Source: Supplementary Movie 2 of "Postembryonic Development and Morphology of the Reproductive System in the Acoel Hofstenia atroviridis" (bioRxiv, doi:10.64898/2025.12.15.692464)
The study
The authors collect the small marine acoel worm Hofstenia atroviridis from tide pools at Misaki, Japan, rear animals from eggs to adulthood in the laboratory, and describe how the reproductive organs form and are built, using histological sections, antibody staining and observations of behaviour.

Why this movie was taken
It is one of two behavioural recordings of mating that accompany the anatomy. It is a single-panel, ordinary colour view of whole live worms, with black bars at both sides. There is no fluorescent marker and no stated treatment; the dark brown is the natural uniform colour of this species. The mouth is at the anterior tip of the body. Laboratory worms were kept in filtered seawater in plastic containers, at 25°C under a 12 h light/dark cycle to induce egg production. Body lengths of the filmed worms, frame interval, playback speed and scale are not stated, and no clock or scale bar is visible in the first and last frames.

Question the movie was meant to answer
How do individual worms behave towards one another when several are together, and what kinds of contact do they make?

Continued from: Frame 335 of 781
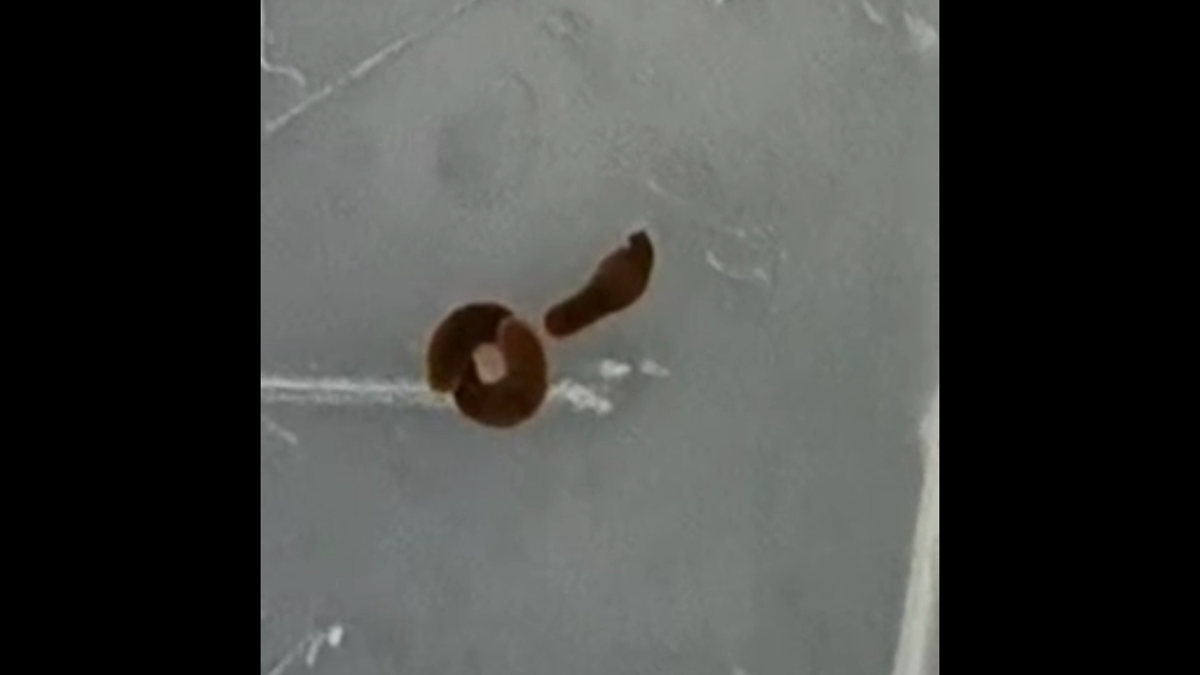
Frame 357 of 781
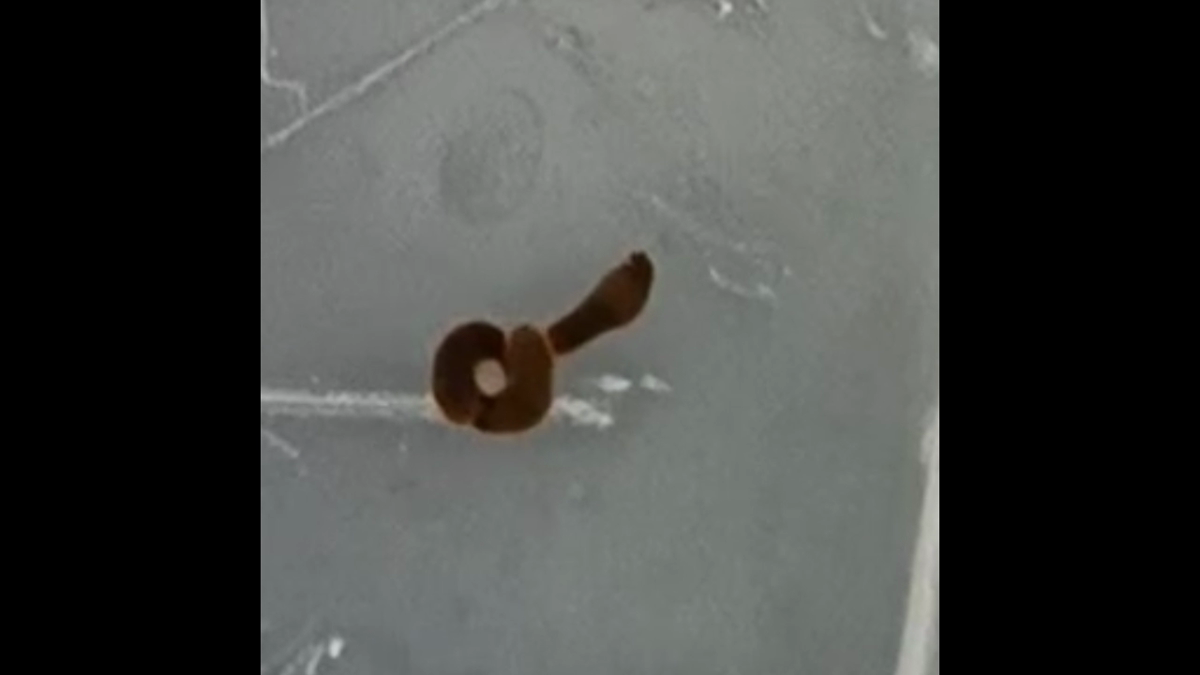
The pair is still circling, so the stillness noted just before was not an anchored hold. The folding worm's probable head creeps anticlockwise from the side of the ring to its underside, following its partner's rear, while the small opening persists and becomes rounder. The partner's head instead straightens outward, opening a notch between its rounded tip and the folding worm's body. Longitudinal muscle on its inner side probably relaxes there. The contact is asymmetric again, with the roles reversed from the earlier reach: this time it is the partner's head that partly loosens.

The gap to the third worm shrinks gradually and has apparently closed by the end, with that worm's nearer end against the side of the partner's front region. Most of the closing comes from the partner's outward swing, since the third worm moves only slightly relative to the container marks. This could be chance touch or mutual sensing. The third worm's head is not identifiable, so the contact cannot be called biting or mating.

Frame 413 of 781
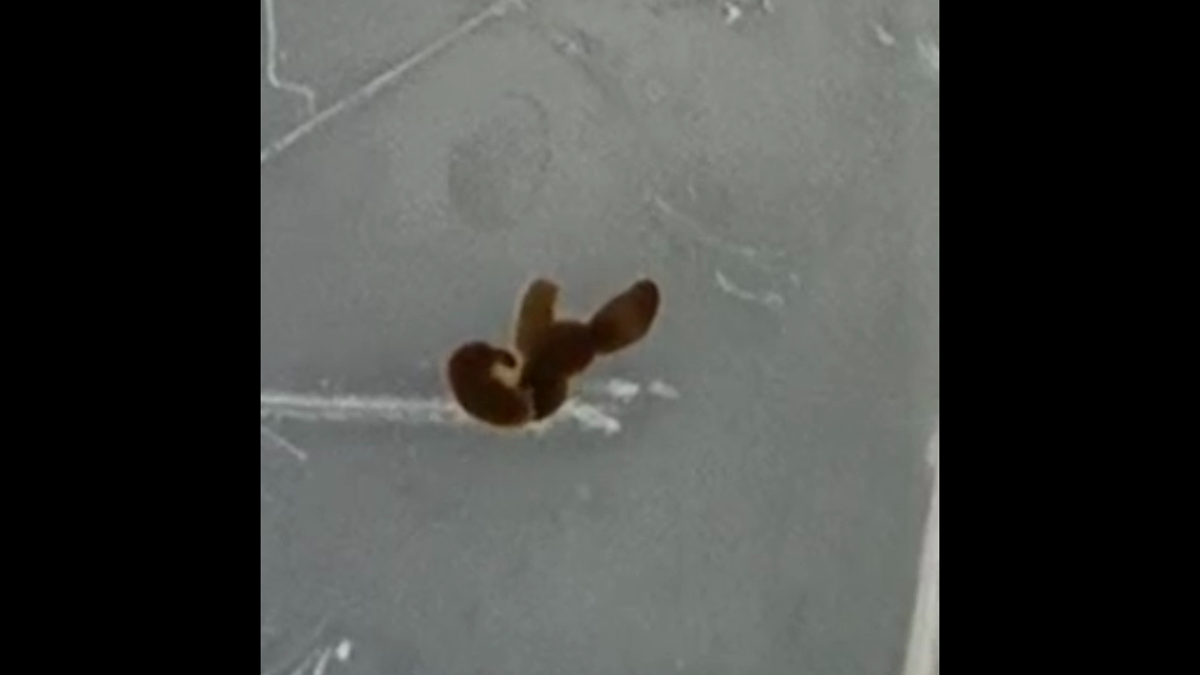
The third worm first draws back and then lunges onto the partner. It shortens slightly and pulls its nearer end away, so the apparent touch gives way to a thin gap, while the partner's head goes on straightening and the notch between it and the folding worm's tail widens. The ring is thus already loosening before the newcomer strikes. Then, within about ten frames, the third worm's nearer end crosses onto the partner just behind the head and spreads over that region, leaving a waist between its front and rear. This leading end is therefore probably its head, thrown forward by circular-muscle extension after the brief shortening.

The partner's head stretches outward into a long, pale lobe, fast at first and then holding. Pigmented tissue thinned by stretching, perhaps squeezed from behind by the newcomer, could explain the paling, and the pull may be a recoil or an escape effort. Speed alone does not separate a bite from a mating strike, because mouth and penis lie close together. The authors describe a forceful penis stab after probing, and unilateral attempts made without waiting for the recipient to form a ring, so a one-sided mating attempt is the more likely reading here, though no penis is visible.

The folding worm's curled tail tip is exposed as the ring opens, although its probable head still presses against the partner's rear.

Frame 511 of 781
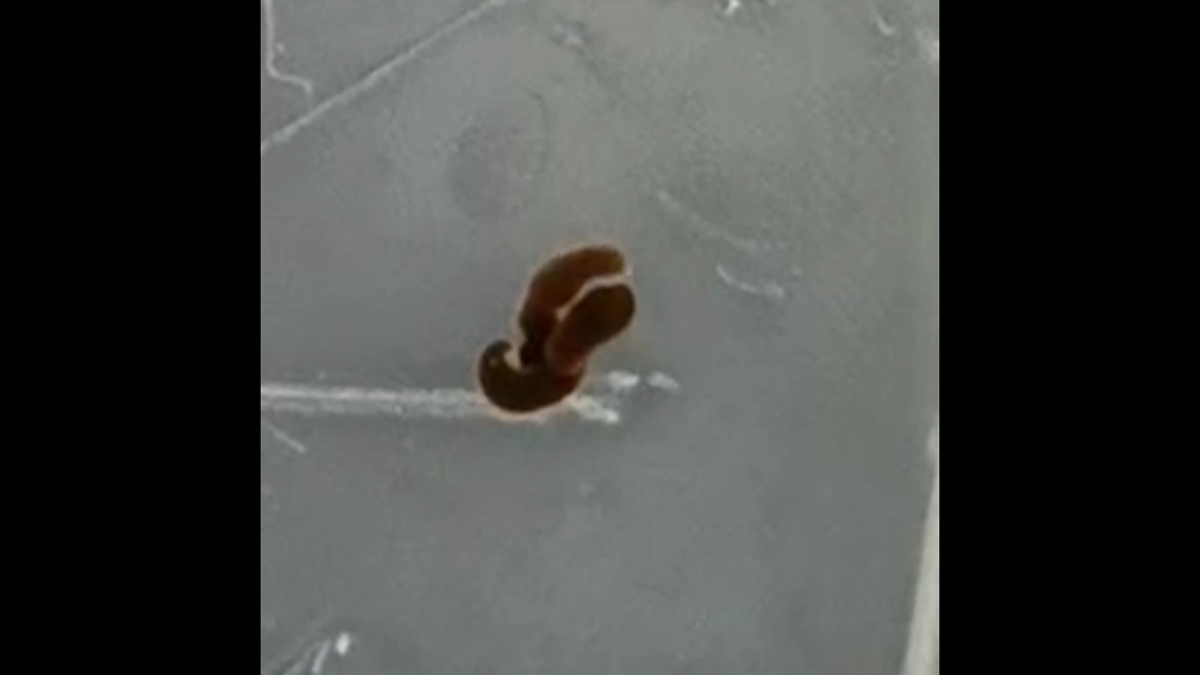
The partner is pulling forward while its rear is held back, and its front swings repeatedly over the newcomer instead of leaving. Its pale front region lengthens and bends down along the third worm's flank, almost to that worm's tapered end, then quickly straightens until by mid-interval it points away from the group. Late and quickly, it bends back along the same flank, making a second partial head-to-tail alignment. Meanwhile its rear is drawn into a narrow dark stalk between the third worm's probable head and the folding worm. Circular-muscle squeezing would lengthen the front and alternating one-sided longitudinal contraction would swing it; a grip by one or both neighbours, by mouth or penis, may anchor the rear, though simple compression could also thin it.

The third worm's contact shifts from just behind the partner's head to this rear region, because the partner slides forward past it, and the third worm itself shortens and broadens. The repeated bending back weakens simple escape and is compatible with reciprocal mating, though probing or counter-biting also fits.

The folding worm stays curled, its tail tip exposed and its probable head still in the contact zone. No organ or sperm is visible.

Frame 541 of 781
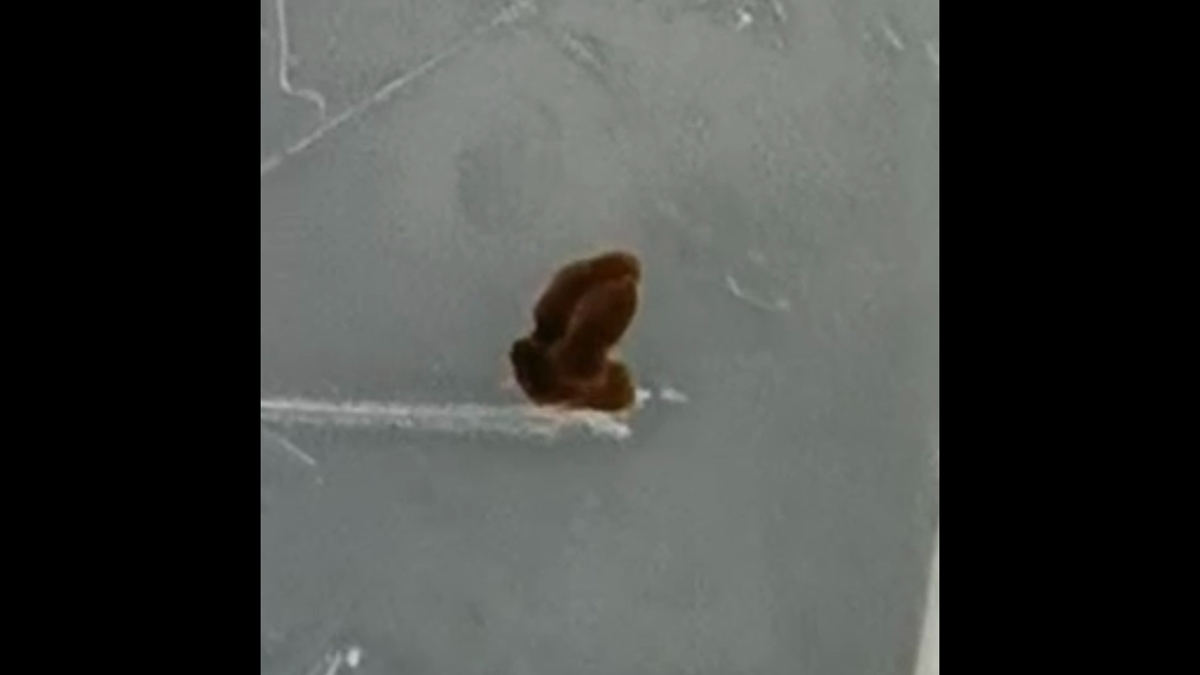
The three worms are packing into one tangle, with contact now three-way. The partner settles its bent front along the third worm's flank: the gap between them narrows steadily to a small teardrop and then closes. Longitudinal shortening on the partner's inner side probably draws it in. This makes the second pairing more sustained than a passing touch, though it could still be mating or counter-biting.

Meanwhile, the folding worm slides forward beneath the third worm. A broad, rounded lobe emerges beyond the third worm's front from about mid-interval and keeps extending, while its curled tail tip opens out and is drawn against the group. The lobe is probably its head pushing free by circular-muscle squeezing and ciliary gliding, although tissue bulging under pressure, or part of the partner's hidden rear, could look similar.

The third worm lengthens and its narrower front now lies across the folding worm's body. Whether it still grips the partner's rear is hidden, and no organ or sperm is visible.

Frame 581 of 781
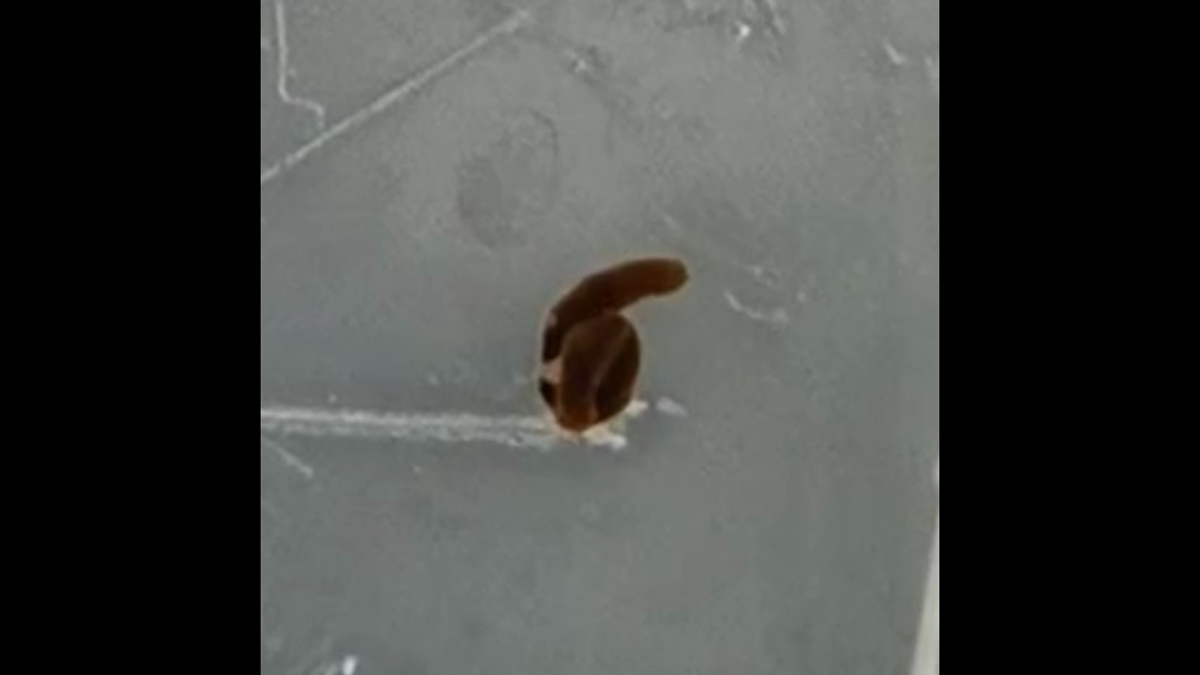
The folding worm and the third worm are becoming the new close pair, while the partner turns its front away. The folding worm's lobe curls up quickly until it lies flush along the third worm's flank, pointing towards that worm's tapered end. The lobe is visibly continuous with the curved body and tail tip below, so it is that worm's head, as I suspected. Meanwhile the third worm slides forward across the folding worm's middle, giving a head-to-tail alignment that suits mating but does not exclude probing or biting. One-sided longitudinal contraction probably makes the curl, with cilia driving the slide.

The partner's probable head more slowly extends past the third worm into open water, so its second pairing was less sustained than I suggested. Its rear remains in the contact zone, perhaps still held. A small pale patch widens there between the three bodies: stretched or everted tissue, or simply floor seen through a gap, so it is not evidence of a copulatory organ.

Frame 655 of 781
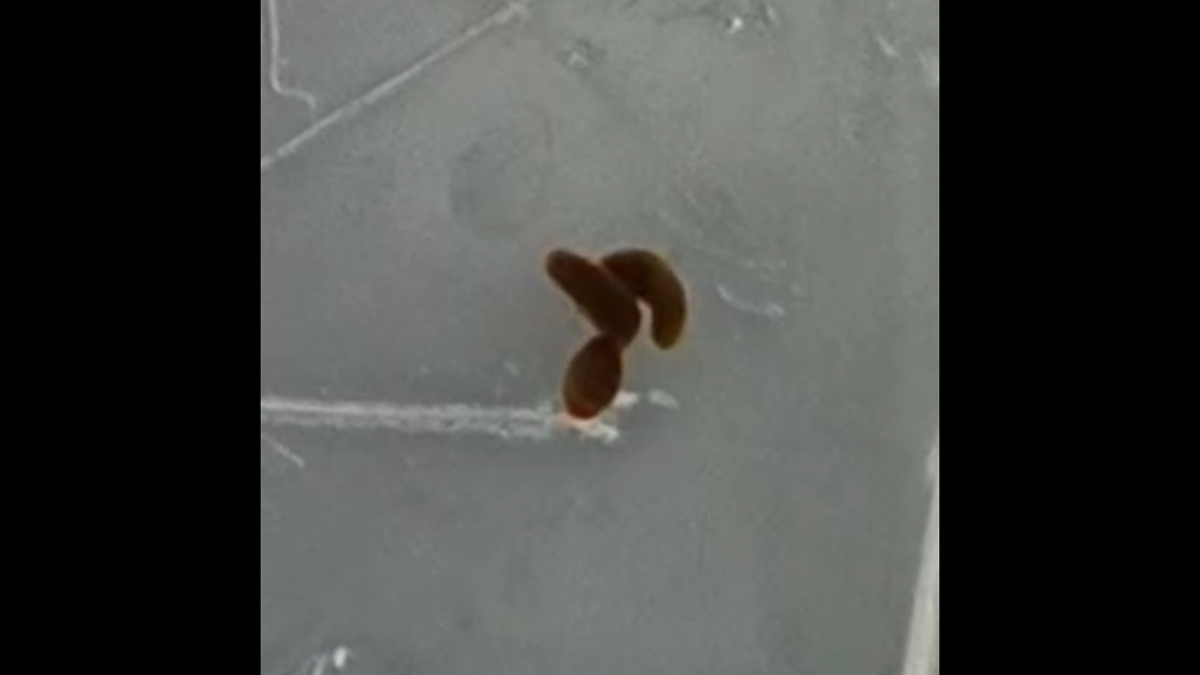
The folding worm is leaving its close pairing with the third worm and climbing onto its old partner. Its probable head first creeps along the third worm's flank, then from mid-interval stretches past that worm's tapered end and over the partner's middle, until its front lies across the partner's back and its rear touches the third worm only near its tapered end. Circular-muscle extension and ciliary gliding probably drive this steady advance.

The partner's rear comes away early as an intact, free tip, so my suggestion that it was still held no longer fits. Late on, the partner curls its head downward while its tail tip slips out of sight beneath the climber. The pale patch changes as these bodies part, which suggests floor seen through a gap. The third worm stays put and shortens into an oval, with no pursuit.

Such rapid switching means no lasting attachment holds these animals together. It fits repeated courtship or mating attempts with changing partners, but probing or simple crawling over remains possible; no insertion is visible.

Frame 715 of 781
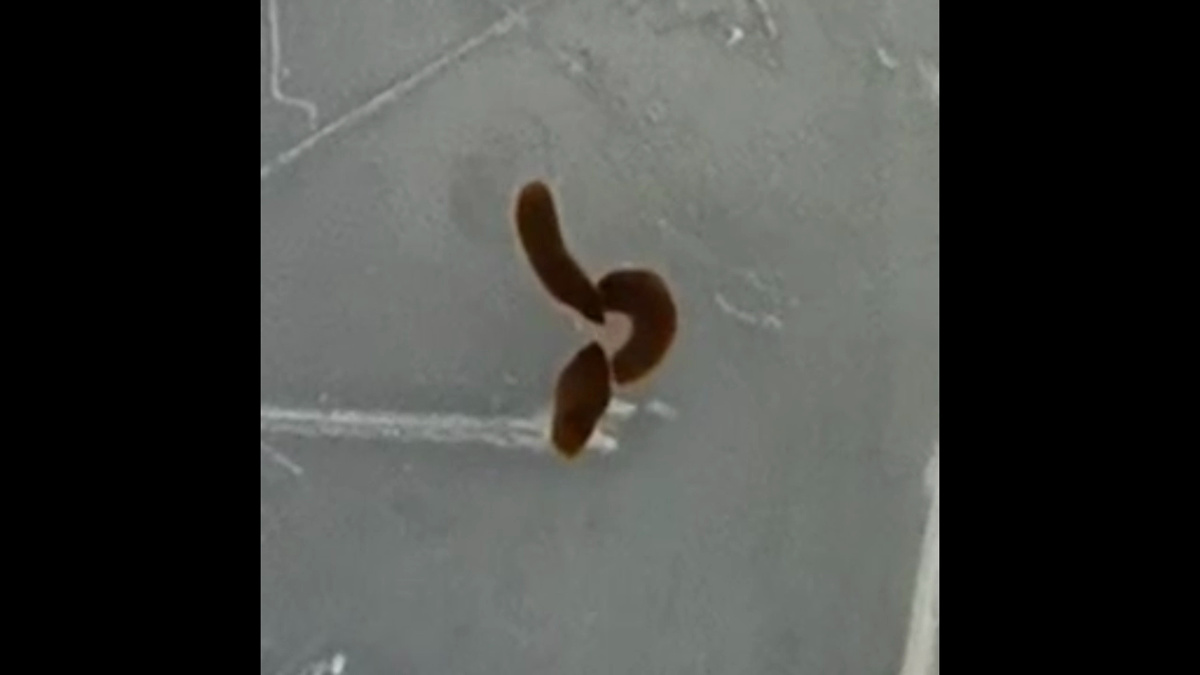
The folding worm is gliding away, so its climb onto the partner was a brief crossing rather than a mating hold. Its probable head advances into open water, slowly at first and then faster, while its body narrows and draws its rear off the partner's back. Circular-muscle squeezing and ciliary gliding would drive this. Its tapered tail slips free of the third worm and ends beside the partner's re-exposed tail, where it may still touch.

The partner does not follow the departing worm. It curls steadily into a C, bringing its probable head to, or almost to, the third worm's side near that worm's tapered end. Stronger longitudinal contraction along the inner side probably makes this bend. An anterior end against a neighbour would allow mating, but the rear is not a required target if sperm are injected through the skin, as in *H. miamia* (PMC13004597), and probing or biting fits as well.

The third worm lengthens from its oval, pushing its broader end outward while its tapered end stays almost in place. No insertion or injury is visible.

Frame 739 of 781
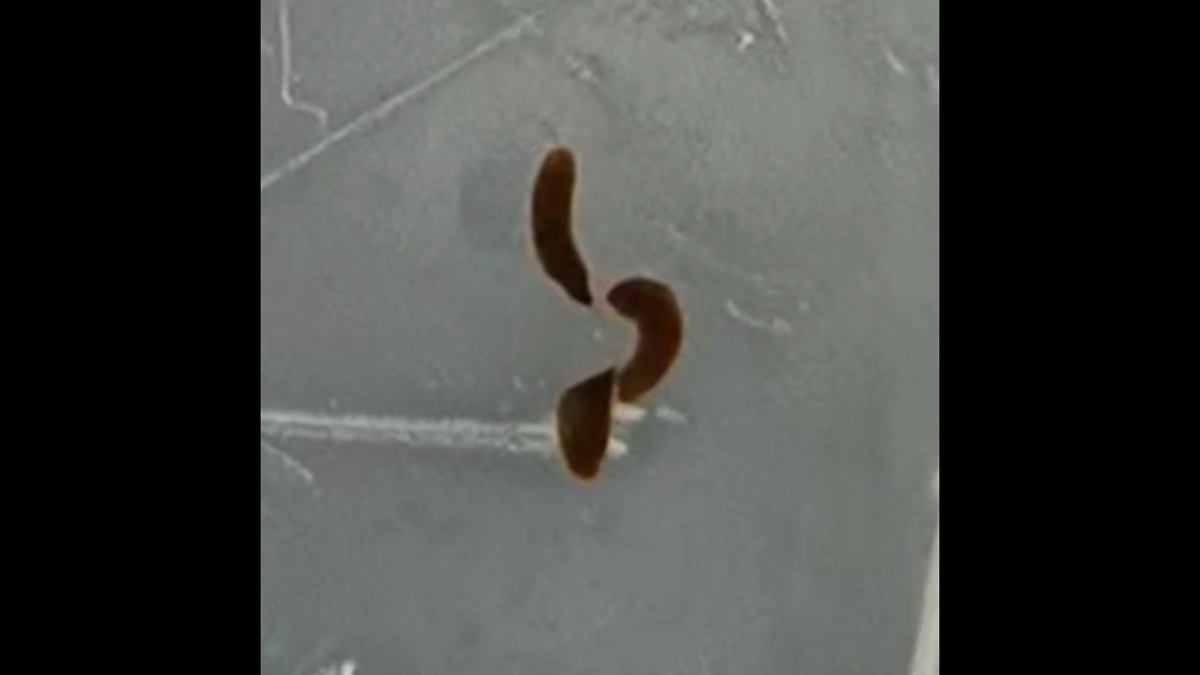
The folding worm breaks its last contact as the other two stay close together. It keeps gliding head-first, probably on its cilia, and its tapered tail slips off the partner's nearer end shortly after mid-interval, leaving a clear, widening gap. Neither neighbour pursues it, and no tissue is stretched between them, so that contact was not a lasting attachment.

The third worm meanwhile advances a little, broad end first, beyond the container's own apparent shift. Its trailing end becomes a sharp tip, while the partner opens its C and extends its adjacent end by a similar distance, remaining beside that tip. The partner may be following by relaxing its inner longitudinal muscle, or may be drawn along by adhesion or a grip. Continued courtship is possible, but only a narrow contact zone remains and no insertion is visible.

The partner's adjacent end narrows as it extends, but it is the same end that earlier reached into open water and then curled down, so it is still most likely the head. Its shape alone would not have told this.

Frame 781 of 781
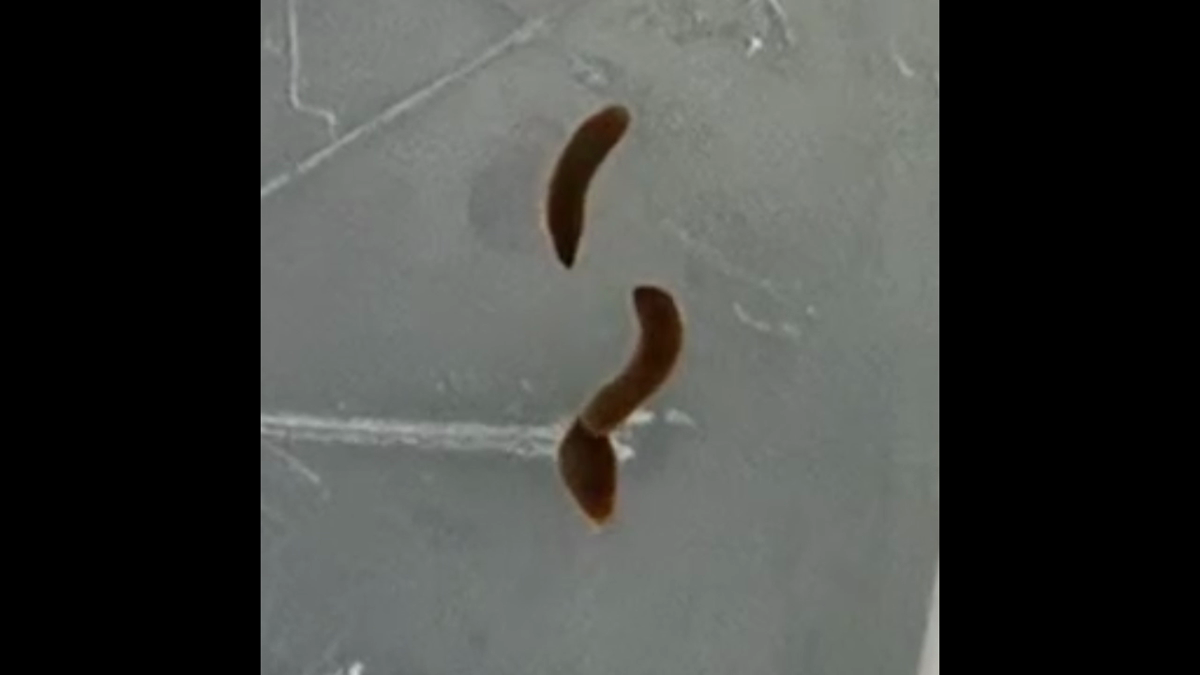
The partner is following the third worm and laying its leading end over that worm's tapered rear. As the third worm glides steadily away and narrows its front, the partner opens its C into a shallow S and lengthens, while its far end stays almost in place. Relaxation of its inner longitudinal muscle, circular-muscle squeezing and ciliary gliding probably drive this reach. The contact starts edge to edge, then the partner's end slides across and hides the third worm's tail tip.

The partner's leading end is rounded and slightly paler at its tip, like the folding worm's leading end, and its trailing end is darker, which supports reading it as the head. The contact is therefore probably head to tail, as at the start but one-sided. It suits courtship or a mating attempt, though probing, biting or adhesion could look the same, and no insertion is visible.

The folding worm keeps gliding off, bending its head to one side, and neither neighbour follows it. Across the recording, contacts form, dissolve and change partners.

